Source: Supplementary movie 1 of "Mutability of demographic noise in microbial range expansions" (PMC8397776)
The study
The authors study demographic noise (change in the make-up of a population from random births and deaths) in bacterial colonies expanding on agar. They develop a method without genetic labels, using cell-sized fluorescent beads as intended tracers of cell lineages, and apply it to E. coli strains, including single gene deletions.

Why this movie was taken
It illustrates the bead method on a colony of E. coli strain DH5α. In the E. coli experiments, 1 µm red fluorescent polystyrene beads are spread on LB agar and dried, then a small droplet of culture is placed on top and grown at 37 °C. Red points are beads; the cells carry no stated fluorescent label, and the source of the diffuse red background is not stated. Single panel, fluorescence microscope (56x in the general methods). The printed clock runs from 0 to 1590 min, about 10 min per frame; what time zero corresponds to is not stated. Scale bar 200 µm. The text does not say which side the colony is on.

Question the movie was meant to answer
What happens to beads on the agar surface over time as a colony grows there, and does it differ by position?

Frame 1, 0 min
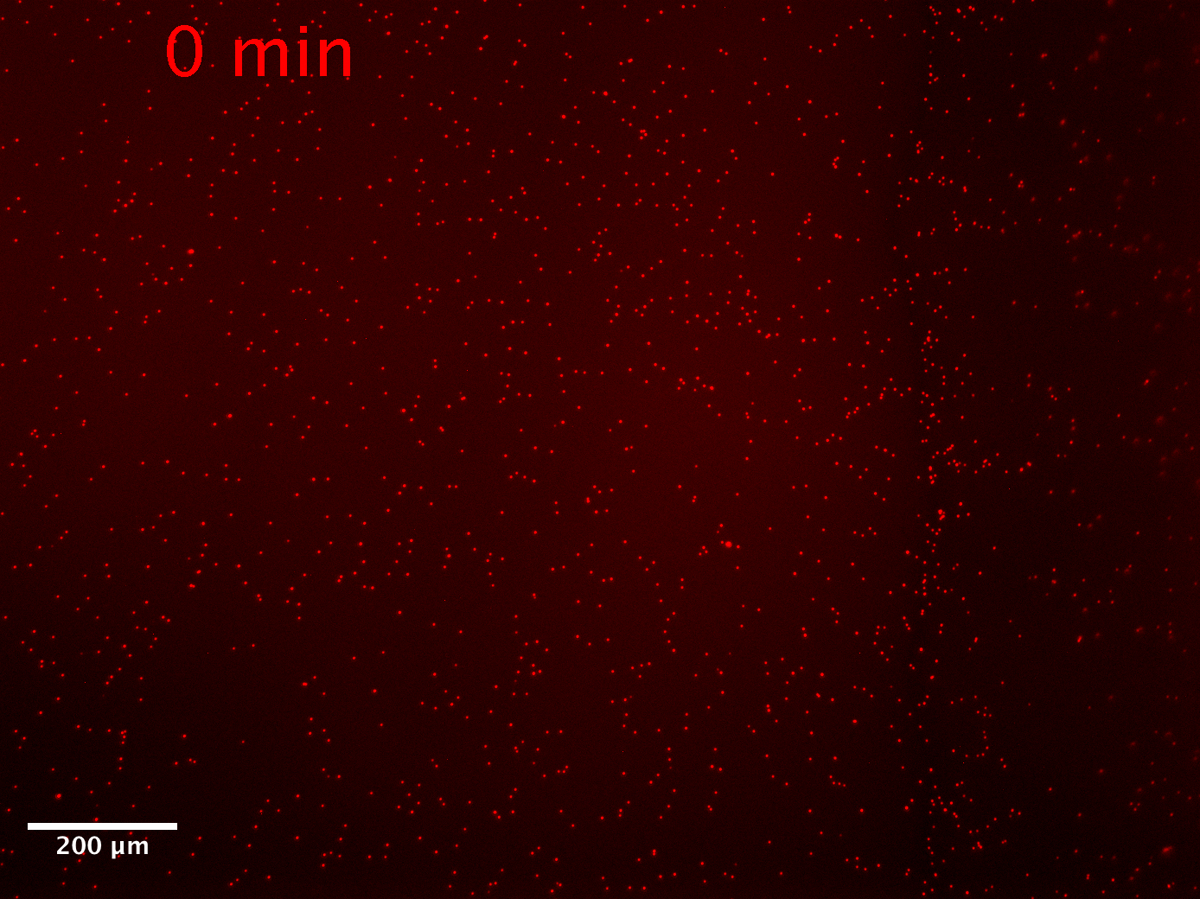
An E. coli colony grows on agar as a dense, mostly non-motile sheet. Cells take up nutrients from the LB below, elongate, divide and push their neighbours outward. In expanding colonies generally, only a growing layer near the rim drives the front forward, so the descendants of a few well-placed front cells come to dominate. Small differences in position and push therefore decide which lineages persist, which is the source of demographic noise. The polystyrene beads are inert and about as wide as a cell. Once the front reaches them, cells should shove them along as they shove each other, so bead paths could stand in for lineages. The test is whether beads are carried, left behind or buried, and whether this depends on where they start.

At clock 0, beads lie mostly as separate points across the field, sharp on the broad, brighter side. They crowd along a nearly straight boundary, beyond which the background is darker and beads blur with distance, so they sit at another height. This probably marks the edge of the inoculated droplet or young colony on the darker side, with beads gathered at its rim during drying. The cells are unlabelled, so only later movement can confirm that, and one frame cannot show whether growth has begun.

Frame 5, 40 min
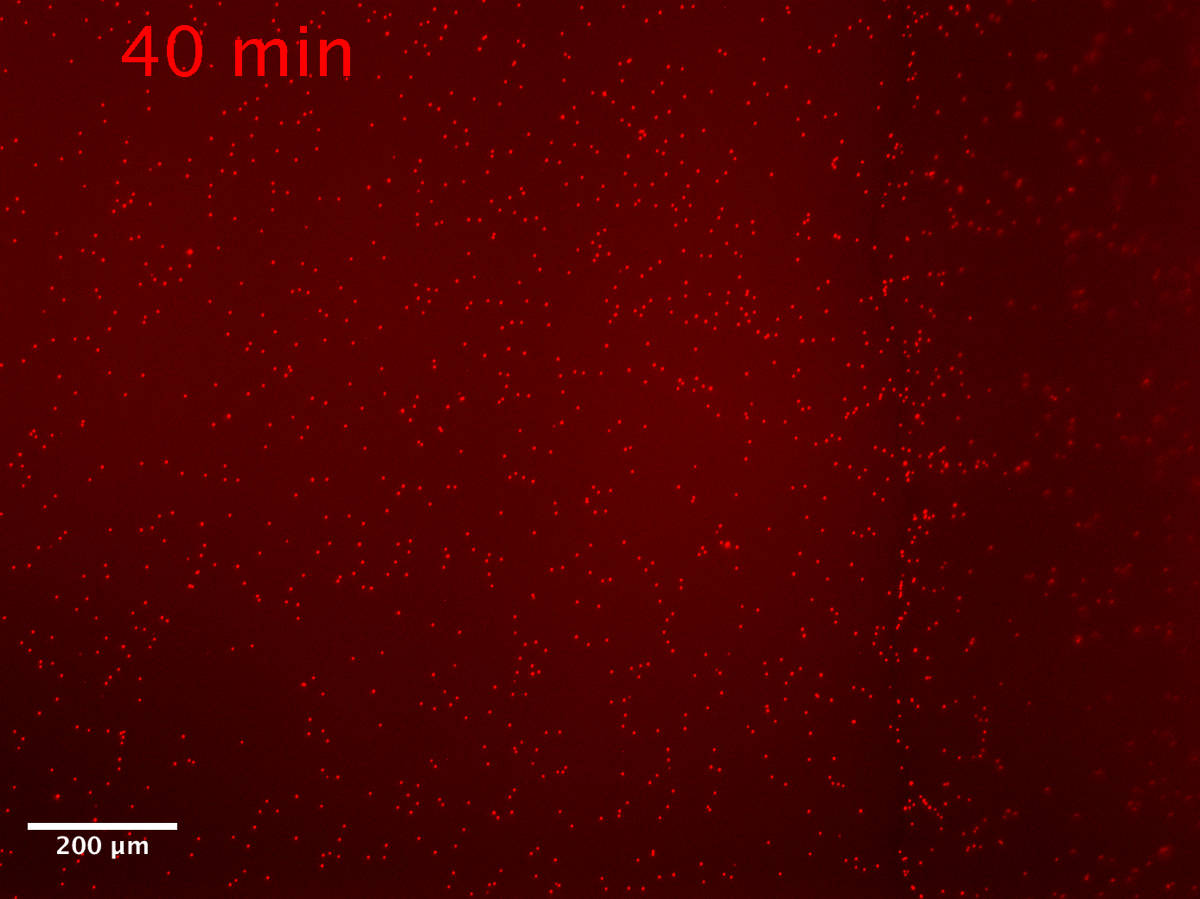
The colony is already expanding, which settles which side it is on: its cells lie on the darker side, and their growing rim pushes onto the bead-covered agar. Rim beads move outward by roughly 25–30 µm in 40 min, fairly steadily from the first interval, while beads on the open agar ahead stay put until the front reaches them. The advancing rim collects these beads, and the loose band tightens in places toward single file, so the crowding at the start may owe as much to earlier pushing as to drying.

Movement fades behind the rim over several tens of micrometres rather than abruptly: beads 20–40 µm inside often move about half as far as the front, those 60–100 µm inside only a few micrometres, and deeper ones barely at all. That is expected if outward push builds up across a growing edge layer. Many inner beads also blur in the first ten minutes without moving sideways. A jump that sudden is a change of focus, not thickening, though it does show that beads inside the colony and on the agar focus at different heights. The background brightens on both sides, so it cannot be read as cell growth.

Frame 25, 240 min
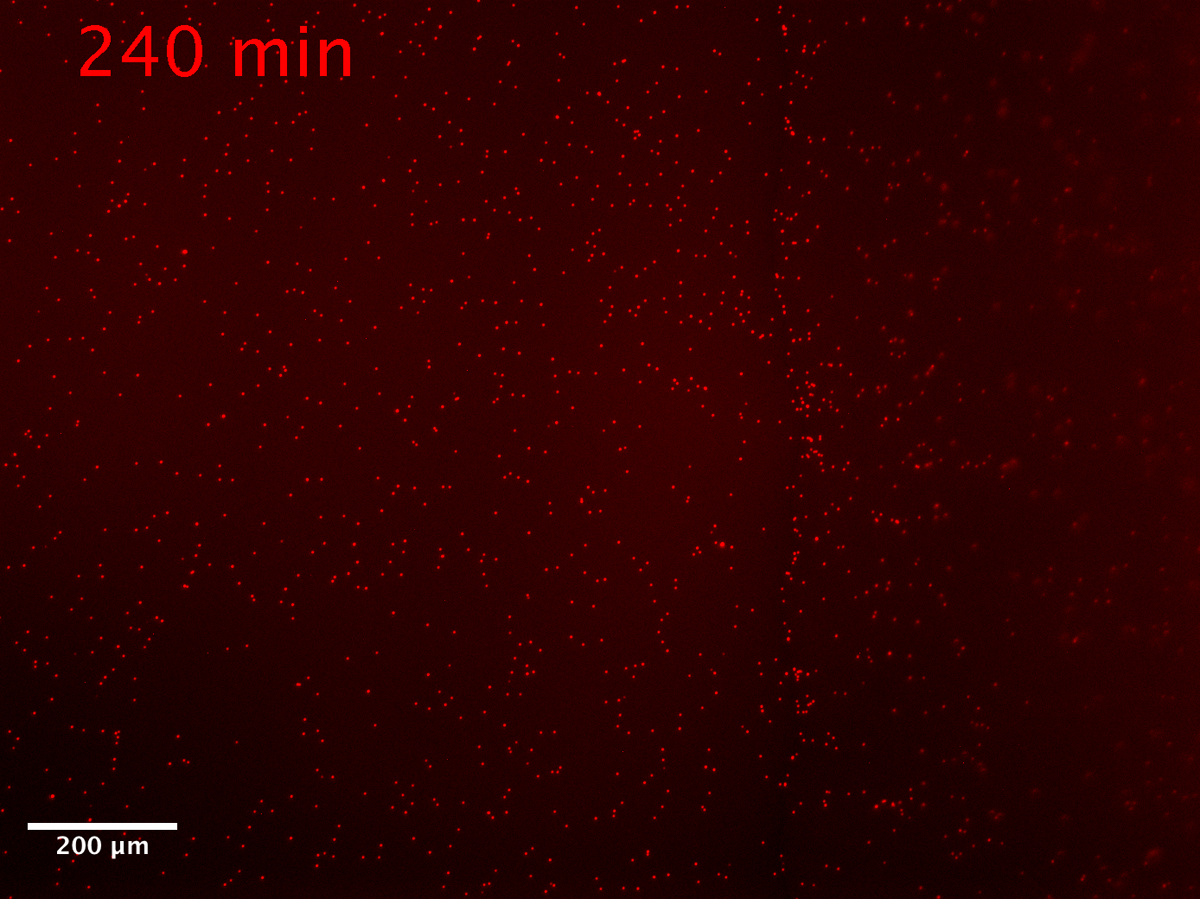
The colony keeps expanding at a nearly constant speed, its rim gaining roughly 125–145 µm in 200 min (about 0.6–0.7 µm/min). Steady advance is what an edge layer of fixed width would give. In other E. coli colonies the flat cells at the margin drive radial spread, while those further in stand up and push upward instead (PMC12106844), so cells left behind may keep growing without adding much sideways push.

The rim now sorts its beads. Some stay at the very edge and travel with it, joined by agar beads picked up on the way; others lag and are left inside, so former rim clusters are drawn out along the direction of expansion. A slight lag probably compounds, because a bead further back gets less push, much as a lineage falls out of the front. Beads 50–100 µm behind the rim still creep outward by some 5–20 µm relative to the agar, and only those well over 100 µm inside are fixed.

Beads left inside blur mainly in one step at 150 min, a refocusing onto the agar rather than growth. The overall background flickers from frame to frame, but the deep interior gains steadily on the agar beneath that flicker and has nearly caught up with it. More cell material above each spot, or more autofluorescence per cell, could do this.

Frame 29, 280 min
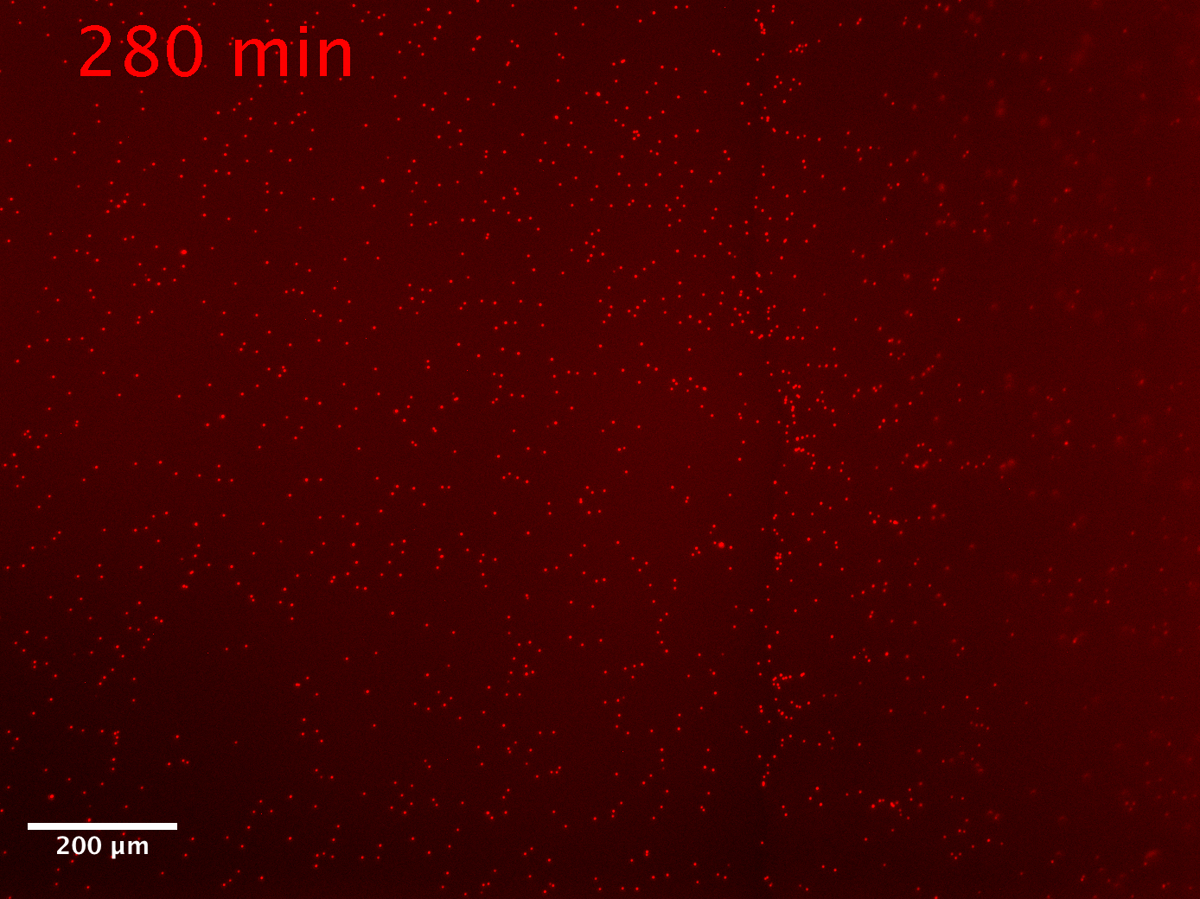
The colony holds its pace, with the leading rim gaining about 25–30 µm in 40 min (roughly 0.65–0.7 µm/min). Its edge cells are probably still growing on LB not yet depleted, much as before.

This interval shows how graded the outward push is. Beads at the very edge keep up with the front, while those in the dense rim cluster midway along it move only about 15–20 µm on the whole and so fall behind. Beads several tens of micrometres further in creep forward by a few micrometres, and deep, blurred beads stay where they are. Near the lower rim a short row of beads is stretching into a slanted chain, its outermost bead travelling about twice as far as the innermost. That pattern fits outward velocity building up across the growing layer.

Distance from the edge is not the whole story, however. Among beads 5–15 µm behind the rim, some move more than 20 µm and close neighbours less than 10 µm. Slow ones may be stuck to the agar beneath the cells while others ride among or above them, a difference this view from above cannot resolve.

Beads on the agar remain still, but the rim is now reaching the denser patch just ahead of its upper half and starting to take those beads in.

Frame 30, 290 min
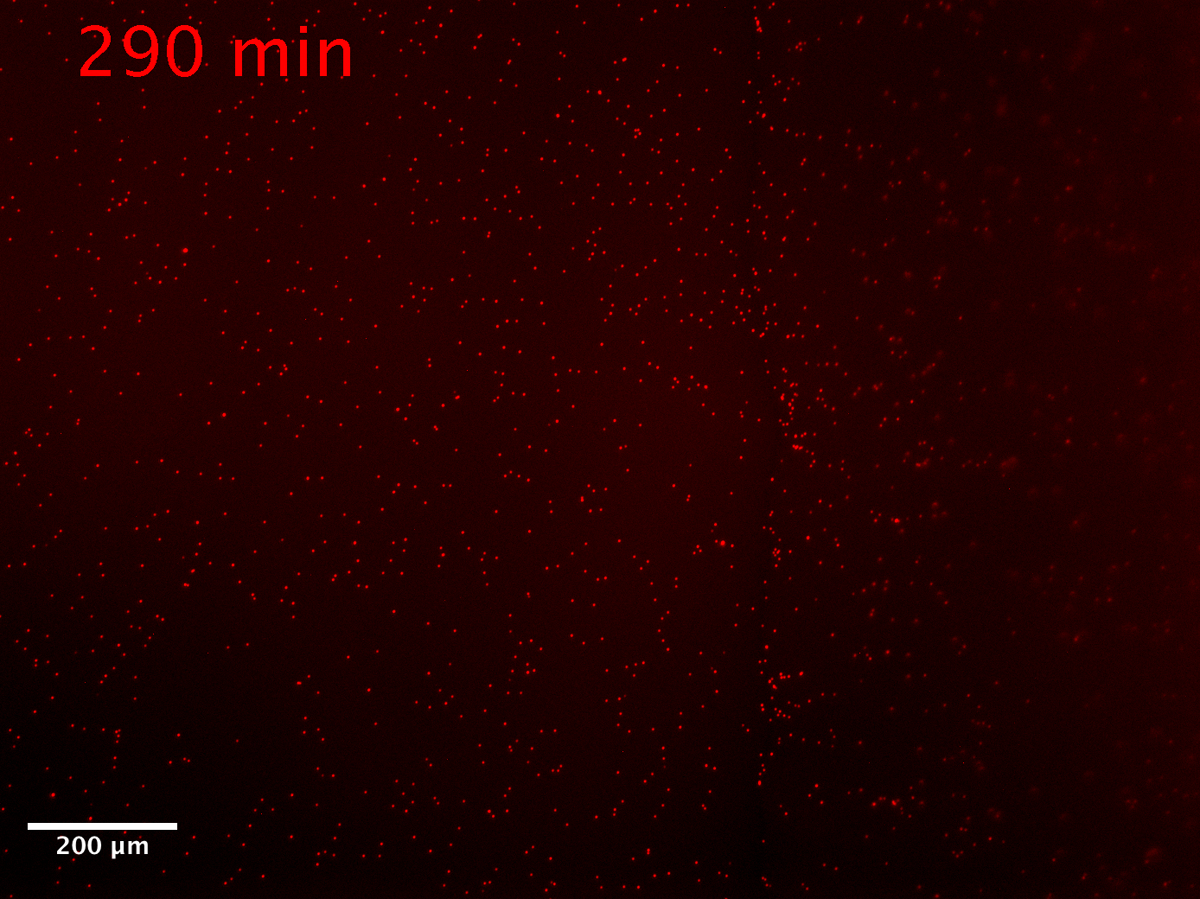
The colony keeps creeping outward by cell growth and division, and ten minutes is probably less than one division cycle, so little rearranges. The outermost rim beads advance roughly 5–8 µm relative to the beads on open agar, a few cell lengths and in line with the earlier pace. Many beads of the dense mid-rim cluster gain half that or less, and beads 30–60 µm inside only 1–4 µm, so the lagging cluster is still being left behind.

The pace allows a guess at how the driving layer works. If cells double every 20–30 min, as E. coli often does on rich medium at 37 °C, and all their growth went sideways, a layer only about 20–30 µm wide would suffice. Outward bead movement instead fades over more than 50 µm, so the sideways stretching is gentler than full-speed growth would give. Part of the growth probably goes upward, as known for cells behind the flat margin of other E. coli colonies (PMC6411370), or beads slip against the cells.

Beads inside the colony look slightly softer, but the agar beads sharpen in the same step, so this is a return of focus to the agar rather than thickening. The background dims across the whole field, so it says nothing about the cells.

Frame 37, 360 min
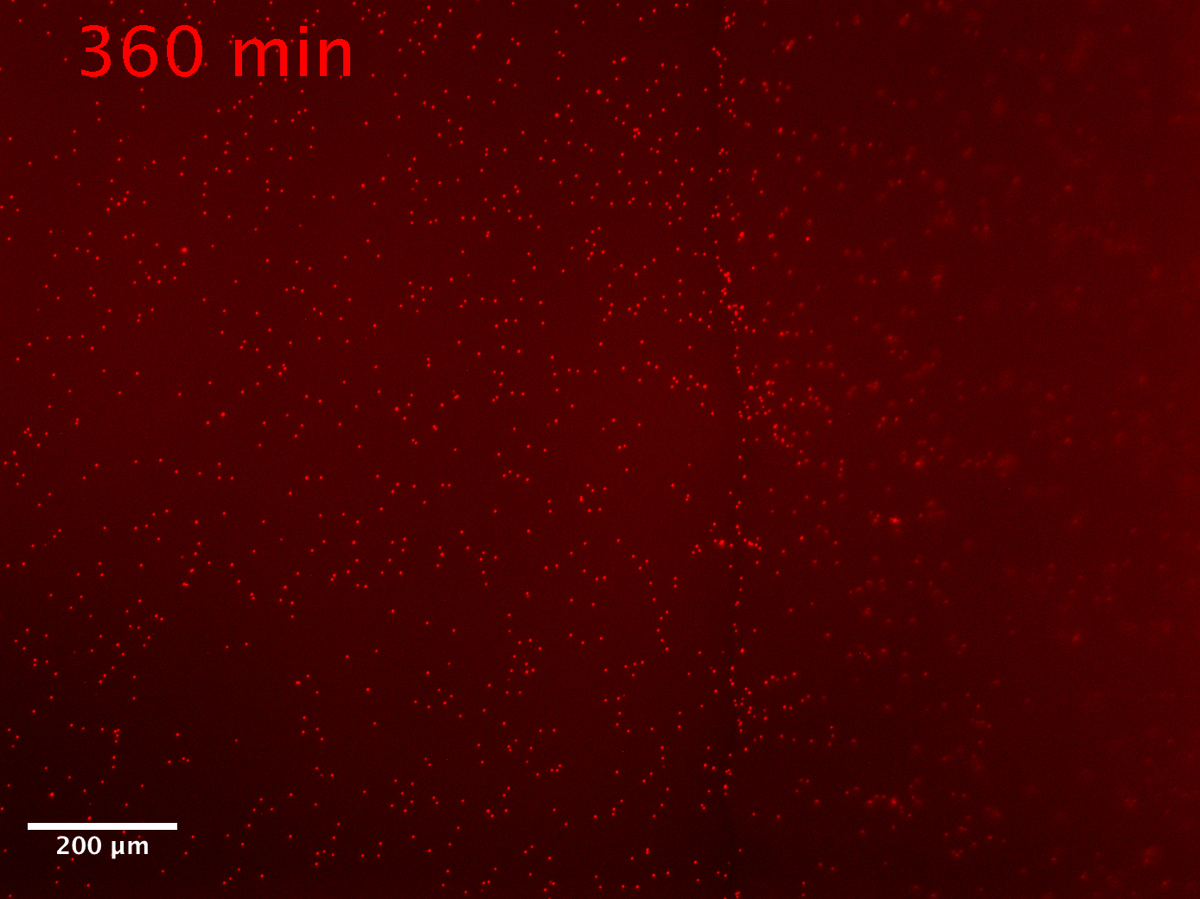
The front cells keep the colony advancing while sweeping up the dense bead patch ahead of its upper half. The rim gains about 40–45 µm in 70 min, roughly 0.6 µm/min, close enough to the earlier pace that there is no clear slowdown. The patch, loosely scattered at 290 min, is now largely packed into a narrow, nearly single file at the edge. The moving edge therefore concentrates beads as well as carrying them. Cells probably shove the beads from behind, and the thin liquid film at the colony margin may help hold them there, a force that would not act on interior lineages.

Just behind the edge, the growth gradient spreads neighbours apart. The mid-rim cluster opens into a looser group, its outer beads still moving and its inner ones lagging. The lower cluster becomes a longer row trailing inward from the front.

Beads left inside blur in a single step at 330 min, when the focus is reset onto the agar, so the blur itself is not growth happening then. With agar beads equally sharp after both resets, though, beads deep inside but fixed in place are blurrier than after the reset at 150 min in the zone the rim has recently vacated. That is the better hint that the colony is thickening under or around them.

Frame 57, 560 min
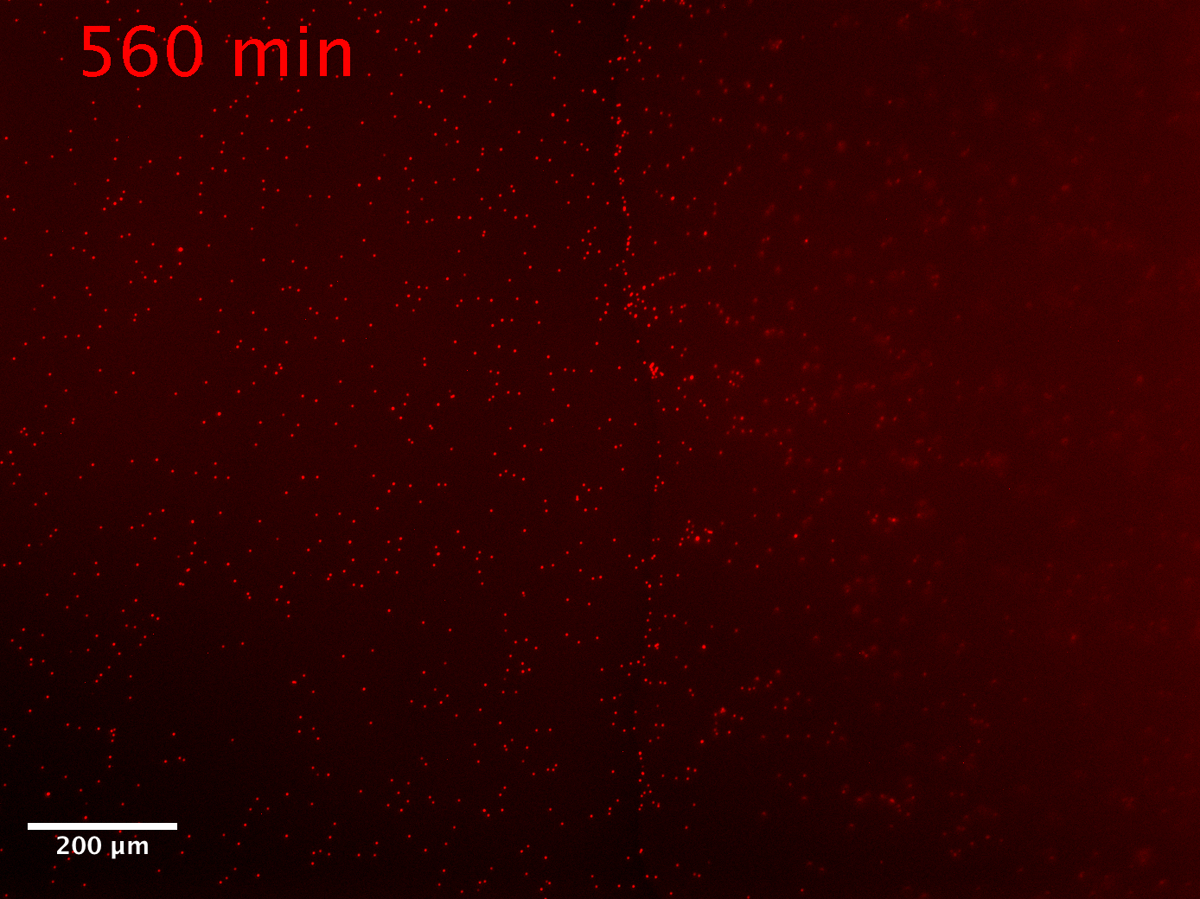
The colony keeps growing outward, its rim gaining roughly 110–130 µm in 200 min (about 0.55–0.65 µm/min). The upper half leads and the centre trails slightly, so the front is now a little uneven. The upper rim holds its earlier pace, while the centre has begun to slow mildly.

The row of beads that straddled the mid-lower rim shows a loss from the front. The rim draws level with it, carries it only some 25–30 µm, mostly before 490 min, then leaves it about 50 µm behind as a nearly stationary cluster. Once displaced inward, beads have evidently dropped out of the growing layer, as a lineage would.

Meanwhile the front recruits agar beads: those along the upper rim are packed into a long single file, and others collect into a compact clump near the middle. The bead set at the edge thus turns over, which cell lineages, with no newcomers from outside, cannot do. Deep beads shift only with the field.

The colony has also overtaken the agar in diffuse brightness: darker inside than outside at first, it is now brighter, with a faint step at the rim and a further rise inward. A reversal between neighbouring regions cannot come from lamp flicker, so the interior is probably accumulating cells, scattering or autofluorescence while its beads stay put.

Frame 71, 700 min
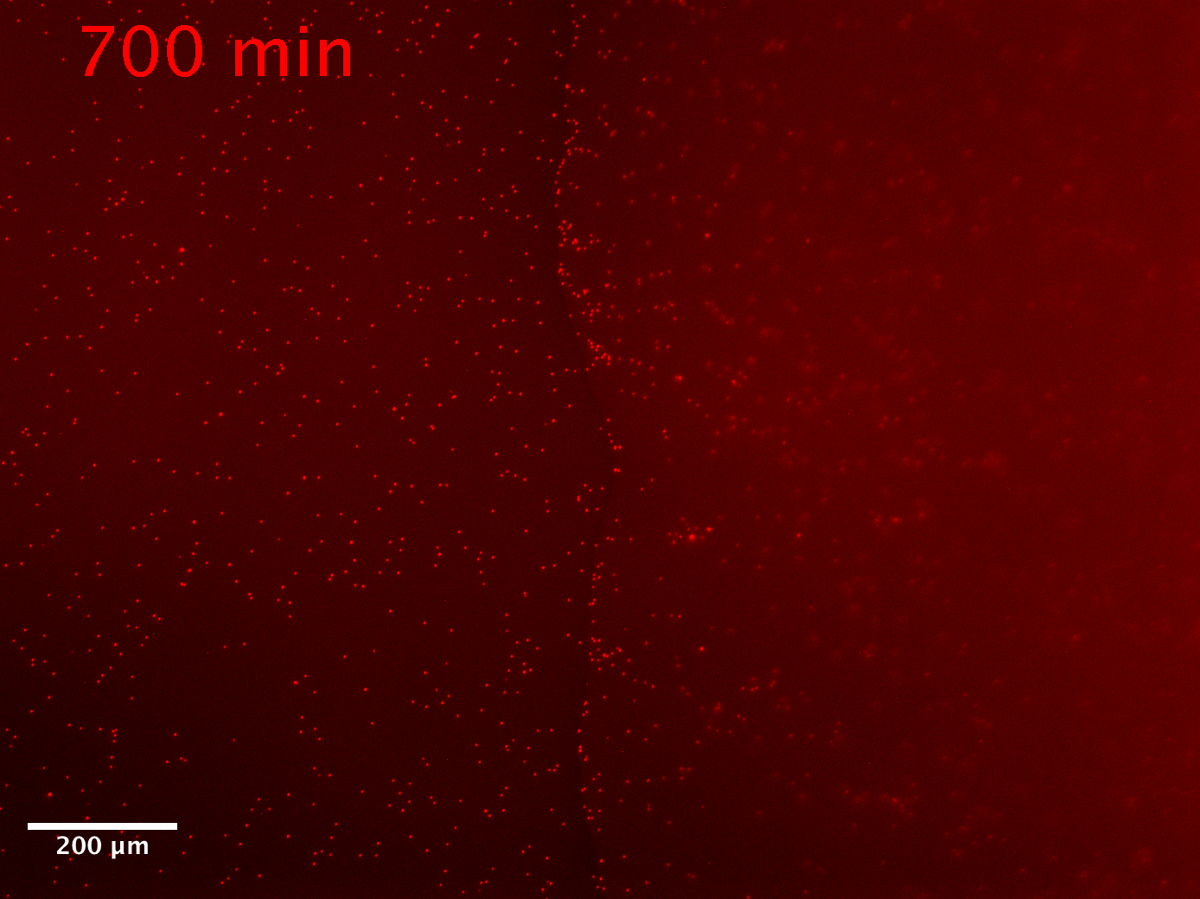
The colony keeps expanding, but its front is becoming more uneven. The upper rim gains about 85–90 µm in 140 min, the lower rim about 75–80 µm and the centre only about 60–70 µm (roughly 0.4–0.65 µm/min). The central lag seen earlier has therefore deepened into a shallow bay, because the centre slows while the upper rim keeps its early pace. Local differences in nutrients, surface wetness or cell number could each slow that sector. The movie cannot separate them, but lineages on the leading flanks should gain territory.

The compact bead clump beside the bay was not dropped. It travels roughly 70 µm near the edge while loosening, so neighbours can stay in the growing layer and still separate. The upper file absorbs a group of agar beads and broadens into a cluster trailing inward, while the mid-lower cluster abandoned earlier stays almost fixed.

Inner beads blur in a single step at 640 min, as they did at 480 min, so each blur is a refocusing onto the agar. Comparing the two resets, with the agar equally sharp, beads at fixed places inside are blurrier the second time. Their optical height above the agar has therefore probably grown, as expected if the colony thickens behind its advancing edge.

